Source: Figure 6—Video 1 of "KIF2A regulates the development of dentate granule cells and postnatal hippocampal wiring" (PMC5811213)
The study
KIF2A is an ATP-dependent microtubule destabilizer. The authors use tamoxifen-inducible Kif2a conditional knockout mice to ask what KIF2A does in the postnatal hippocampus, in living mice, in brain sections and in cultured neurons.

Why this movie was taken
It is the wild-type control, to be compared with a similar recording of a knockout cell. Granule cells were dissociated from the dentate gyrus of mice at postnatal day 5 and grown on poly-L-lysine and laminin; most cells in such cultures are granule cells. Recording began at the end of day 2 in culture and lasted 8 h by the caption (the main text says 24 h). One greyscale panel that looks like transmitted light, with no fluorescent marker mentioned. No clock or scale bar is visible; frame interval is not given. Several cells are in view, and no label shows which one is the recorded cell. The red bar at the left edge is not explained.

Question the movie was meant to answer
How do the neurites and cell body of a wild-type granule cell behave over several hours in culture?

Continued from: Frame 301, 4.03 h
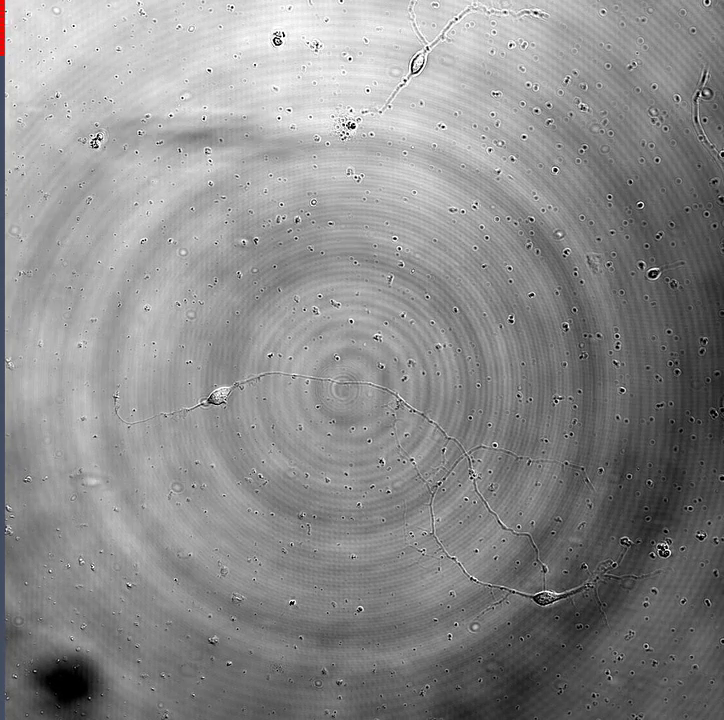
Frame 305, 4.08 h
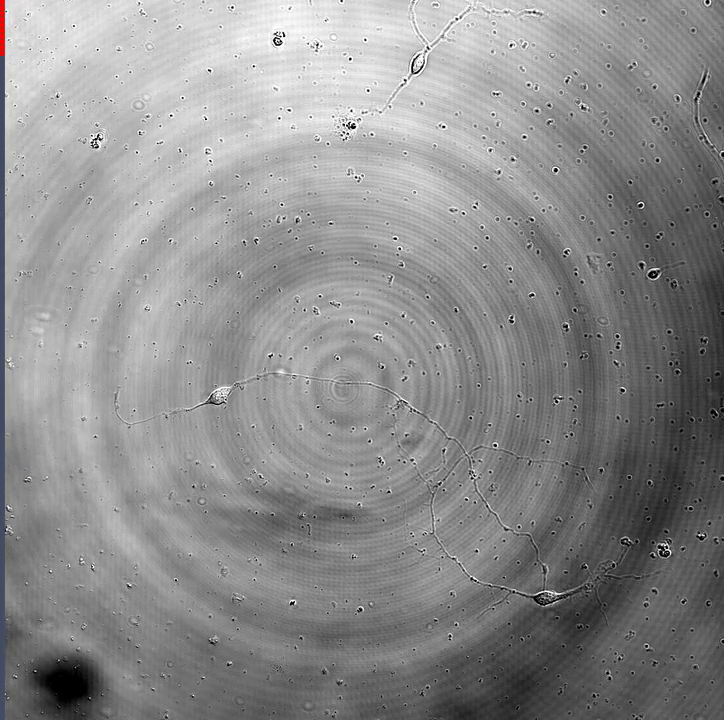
The left neuron is moving its fine spikes outward at both poles over these three minutes, while the neurons' overall layout holds. In the shorter process the spikes have bunched slightly farther from the soma, just short of a small body that has sat on the shaft since the recording began. The step is small, so short-lived filopodia remain possible, but the direction fits the start of another growth-cone-like wave. The turned tip keeps its length and looks slimmer, as if the growth cone has narrowed while pausing.

On the same neuron's axon, the spiky patch has advanced toward the first bend and leaves a smoother stretch behind, as the earlier patches did. The bright spot beside it is floating material and plays no part.

The axon keeps its link to the lower neuron's soma. The swelling just short of it looks a little more drawn out toward the cell body and has not moved back along the shaft, so the withdrawal I raised is not progressing, though a change this small could partly be focus.

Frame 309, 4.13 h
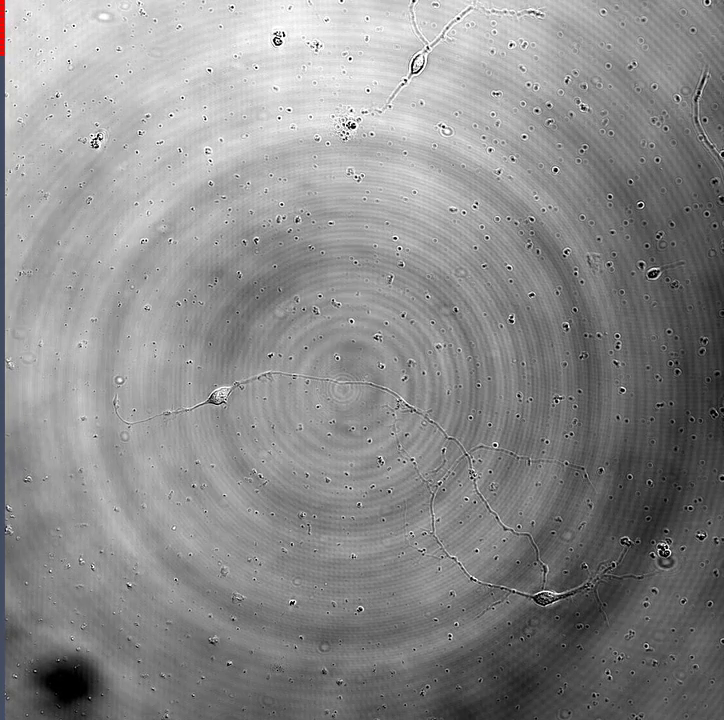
The left neuron is thickening the rough stretch of its shorter process, while the tip beyond the bend draws back slightly and becomes fuller. The thickening gathers at the small body already on the shaft, with short spikes beneath it, and the shaft between it and the soma looks smoother. Earlier cycles also paired a thickening with tip retraction, so another growth-cone-like wave is likely; because the body itself has not moved outward, local bunching of actin-rich membrane still fits. Continued outward movement followed by tip regrowth would favour a wave. The bend is in place for now, though it has detached before.

The same neuron's axon carries its spiky patch on into the first bend, leaving the stretch behind it smooth. Its steady advance over successive images supports a growth-cone-like wave here more strongly than isolated filopodia would. The axon's thin link to the lower soma and the swelling beside it persist unchanged, so withdrawal there is still not progressing.

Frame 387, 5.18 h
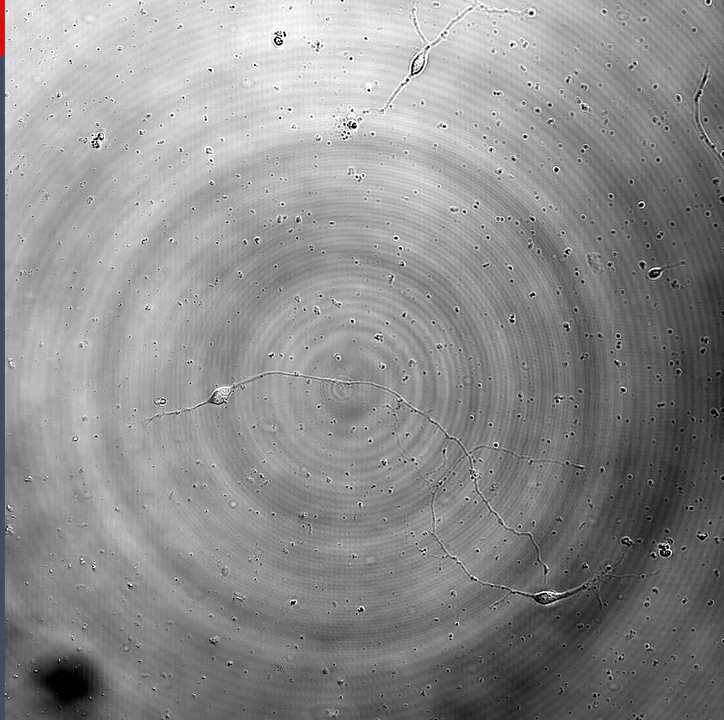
The left neuron takes its shorter process through two withdrawals. The first patch moves on to the bend while the turned segment shrinks back to it within about ten minutes; the segment then regrows, briefly curls over and straightens. It shrinks again from about 4.9 h as another spiky patch gathers, and collapses within the last ten minutes or so, taking the bend with it. Any adhesion or microtubule support there was reversible. The process now ends nearer the soma in splayed filaments. The first round completes the patch, withdrawal and regrowth sequence; the second still lacks regrowth, so detachment followed by contraction is possible. KIF2A might help disassemble the microtubules here, though this movie cannot show it.

The same neuron's axon sends its spiky patch past the first bend, then a larger one that thickens the shaft well beyond it. Its side twig before the crossing lengthens toward the lower neuron's axon, and its thin link to the lower soma persists.

The lower neuron is losing thin ends: its axon withdraws the fine segment beyond its last bend and becomes compact, and the short process on the axon side of its soma shrinks to roughly half. The somata stay put, so stability still favours the main shafts.

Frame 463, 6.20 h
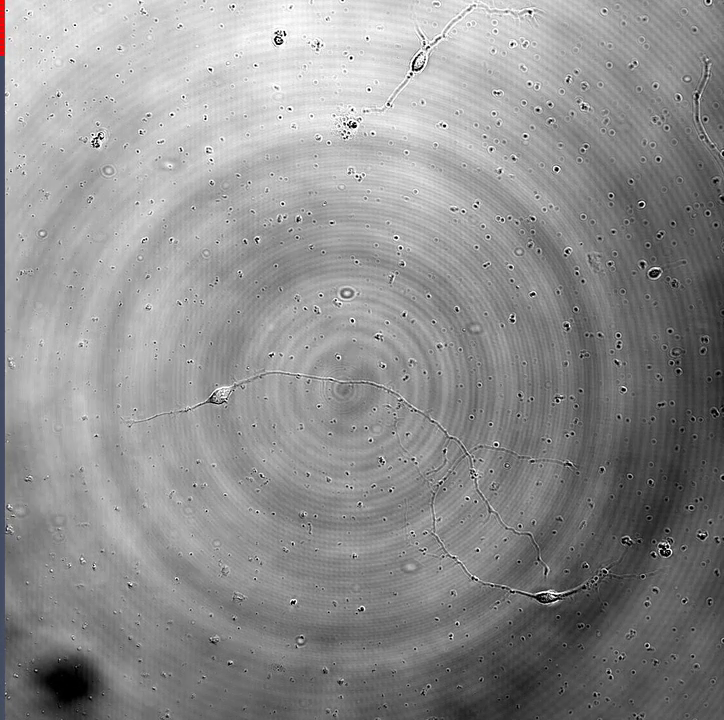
The left neuron regrows its shorter process, loses it again and regrows it once more. The first regrowth restores the turned segment along its old path within about a quarter of an hour. Near 5.7 h a spiky patch forms close to the soma and travels outward, the turned segment thins and collapses, and patch and tip meet well inside the bend at about 6.0 h. The splayed growth cone then advances as a smooth, nearly straight shaft to just past the bend. Because the moving patch, the withdrawal and the regrowth are all visible, a growth-cone-like wave explains this cycle better than detachment alone.

The same neuron's axon has lost its thin link to the lower neuron's soma and now ends just short of it. Contact lasting hours was therefore reversible, although a strand too fine to resolve could remain.

The lower neuron withdraws its descending branch, its short process on the axon side is down to a small stub, and its axonal tip has slipped back. Those thin branches probably lacked lasting adhesion or microtubule support; any contribution of KIF2A is untested here. The upper soma begins to shorten and round up near the end. The main shafts and the somata of the left and lower neurons stay put.

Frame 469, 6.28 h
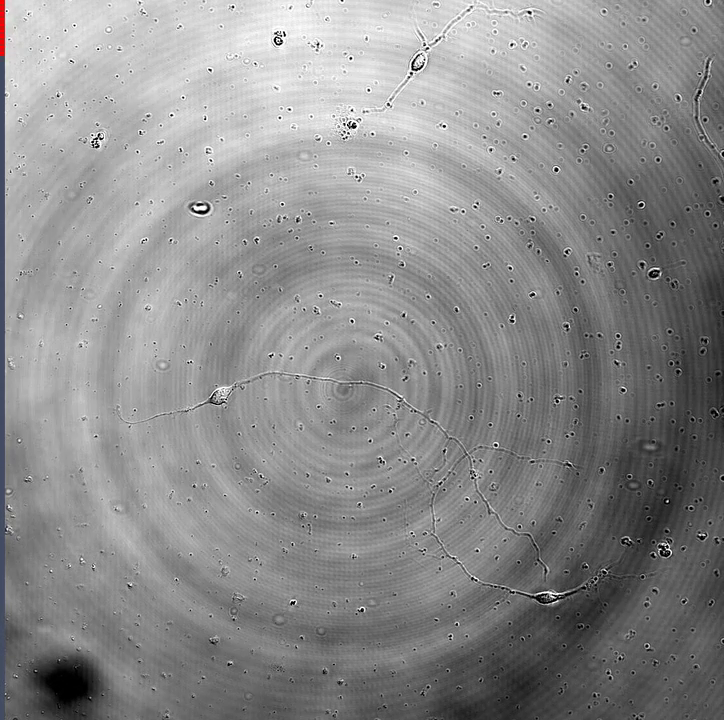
The left neuron is turning the regrown tip of its shorter process rather than lengthening it straight ahead. Over about five minutes the splayed end gives way to a thin, smoothly curved hook that bends away from the shaft's previous line, with the shaft behind it unchanged. One filament of the growth cone has probably gained adhesion and become the leading edge while the others folded away. The bend seems to favour the same side as earlier turns, which would fit a local adhesive cue or a persistent bias in the growth cone. Earlier hooks were lost, so this one cannot yet be taken as microtubule-stabilized.

The same neuron's axon sends a fine tip slightly closer to the lower neuron's soma, probably a probing filopodium; renewed contact is not clear. The somata, axon shafts and crossing hold. The bright bodies passing the left soma are floating material, so they give no evidence of a new wave.

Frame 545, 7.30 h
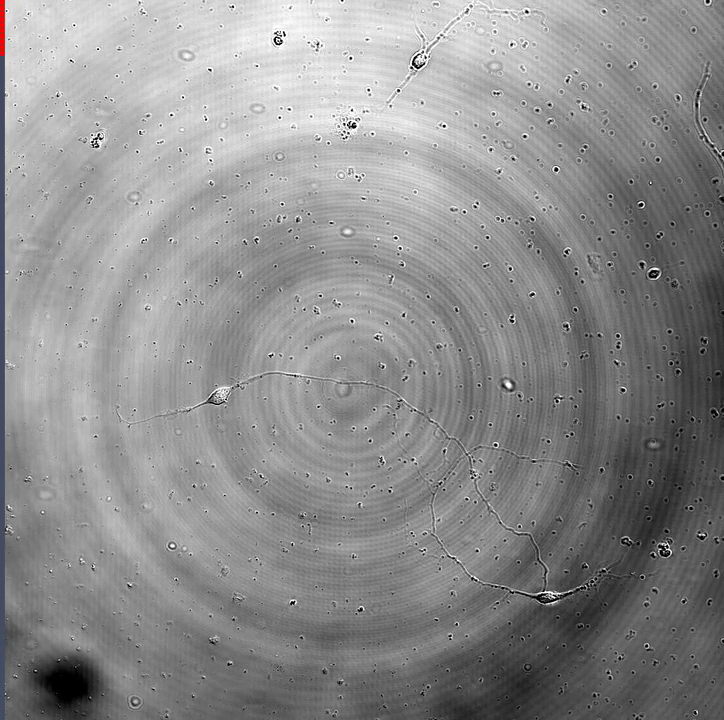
The left neuron has re-established its axon's contact with the lower neuron's soma. The end first drew back a little farther, then spread into a growth cone and closed the gap at about 7.2 h, and now runs as a continuous shaft to the cell body's edge. Repeated loss and return suggests a reversible contact; a synapse cannot be inferred. A small spiky patch passed the axon's first bend shortly before, but it was far from the tip, so the advance cannot be tied to it.

The same neuron's shorter process goes through a whole cycle. Spikes travel outward from the soma, the hook collapses and the tip withdraws well inside the bend by about 6.6 h, then regrows over some twenty minutes and rebuilds a longer hook on the same path. A new spiky patch is now moving out and the hook is shrinking again, so its presence at both ends of the hour does not mean it was anchored throughout.

The upper neuron's soma has rounded, and its lower process has lost the bent end beyond the former turn, while its opposite branch now curves at the tip. This could be retraction or declining health. The small right-hand cell's stub has become hardly visible, through thinning or focus. The left and lower somata and the main axon shafts hold.

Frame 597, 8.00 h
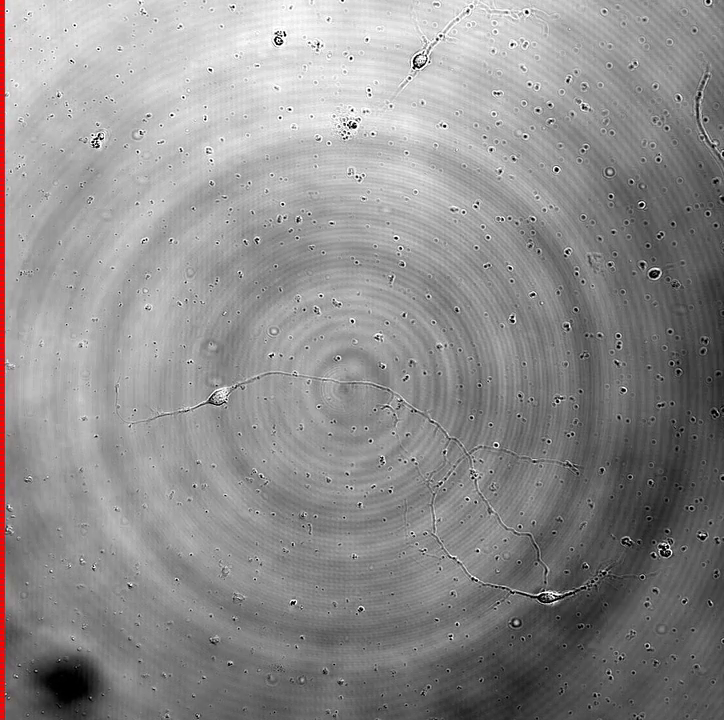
The left neuron loses the hook of its shorter process and then regrows it longer. The turned end is gone within minutes, the spiky patch meets the withdrawing tip inside the bend, and about a quarter of an hour later a hook has grown back along the same path, reaching farther than before. Rapid regrowth to the same side strengthens the case for a local adhesive track or a persistent growth cone bias. Late on, spikes splay near the soma and shift outward while the hook thins, as at the start of the earlier cycles; the recording ends before any tip withdrawal.

A fine branch tip beside the left neuron's axon has become more distinct and curled, probably exploratory, though its parent axon is uncertain. The left axon still reaches the lower soma, but its last stretch has thinned to a beaded strand, as it did before contact was lost earlier. The upper soma stays rounded, its lower process has thinned toward its end, and a round bead on that process has moved toward the soma. The left and lower somata remain anchored. Over eight hours, then, these two wild-type neurons keep their main shafts while the left one repeatedly withdraws and rebuilds its minor process, the baseline for judging KIF2A loss.

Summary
These presumed granule neurons, already polarized at 0.00 h, keep their long axon-like shafts while repeatedly rebuilding thin ends. In neurons generally, actin-driven growth cones explore, and microtubules consolidate what they gain; neither was imaged here. The left neuron's shorter process withdraws to or behind its bend nine times, near 0.5, 1.2, 2.2, 3.0, 4.3, 5.2, 6.0, 6.6 and 7.4 h, about every 50 minutes, and regrows each time. A spiky thickening precedes each withdrawal and in most cycles can be followed outward, suggesting growth-cone-like waves; others travel along the start of its axon. That axon reaches the lower neuron's soma by about 1.9 h, lets go briefly near 2.6 h, holds on until about 5.7 h and regains contact near 7.2 h. The lower neuron loses its descending branch and most of a short process by 6.20 h. The recording holds 160 distinct images, one every 3 minutes over the caption's 8 h. The text's 24 h would make the cycles threefold slower, below the one to two waves per hour reported in hippocampal neurons (PMC4805541), so 8 h fits better.

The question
The movie answers this partly. The left and lower cell bodies stay anchored once slight field drift is discounted, and sprout no lasting processes; the main axon shafts and their crossing persist (0.00 to 8.00 h). The minor process cycles between retraction and extension with little net gain, and several thin branches disappear. The left axon advances modestly onto the neighbouring soma, and its side twig before the crossing lengthens (2.71 versus 5.18 h). Wild-type behaviour is therefore a stable layout with reversible ends, without runaway branching. Few cells, an unidentified recorded cell and no markers limit this. In the companion knockout recording, a central neuron grows new processes from its soma, which the left and lower cells here do not.

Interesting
1. The shorter process usually rebuilds its turn at the same place, beside a settled particle, although it can lift off the bend (3.8 h) and once took a straighter course (2.4 to 2.6 h). Its growth cone may follow a laminin edge or adhesive residue. I am confident of the recurrence, not the cause. Patterned laminin and membrane labelling could test this.

2. Each cycle pairs a spiky thickening with tip retraction, then regrowth, yet little net length is gained. Whether such waves drive growth (PMC4805541) or only cycles (PMC5741660) is disputed; these cycles fit the second view better. Confidence in the pattern is high, in actin as its cause moderate. LifeAct and EB3 kymographs in both genotypes would show whether actin waves and microtubules precede extension.

3. From about 6 h the upper soma rounds and its lower process shortens, while the small right-hand cell's stub fades. Some cells in the knockout recording also round up or fragment, so culture or imaging stress shared by both is plausible; pruning and focus may contribute. Confidence is low. Unilluminated sister fields and viability dyes would separate these.

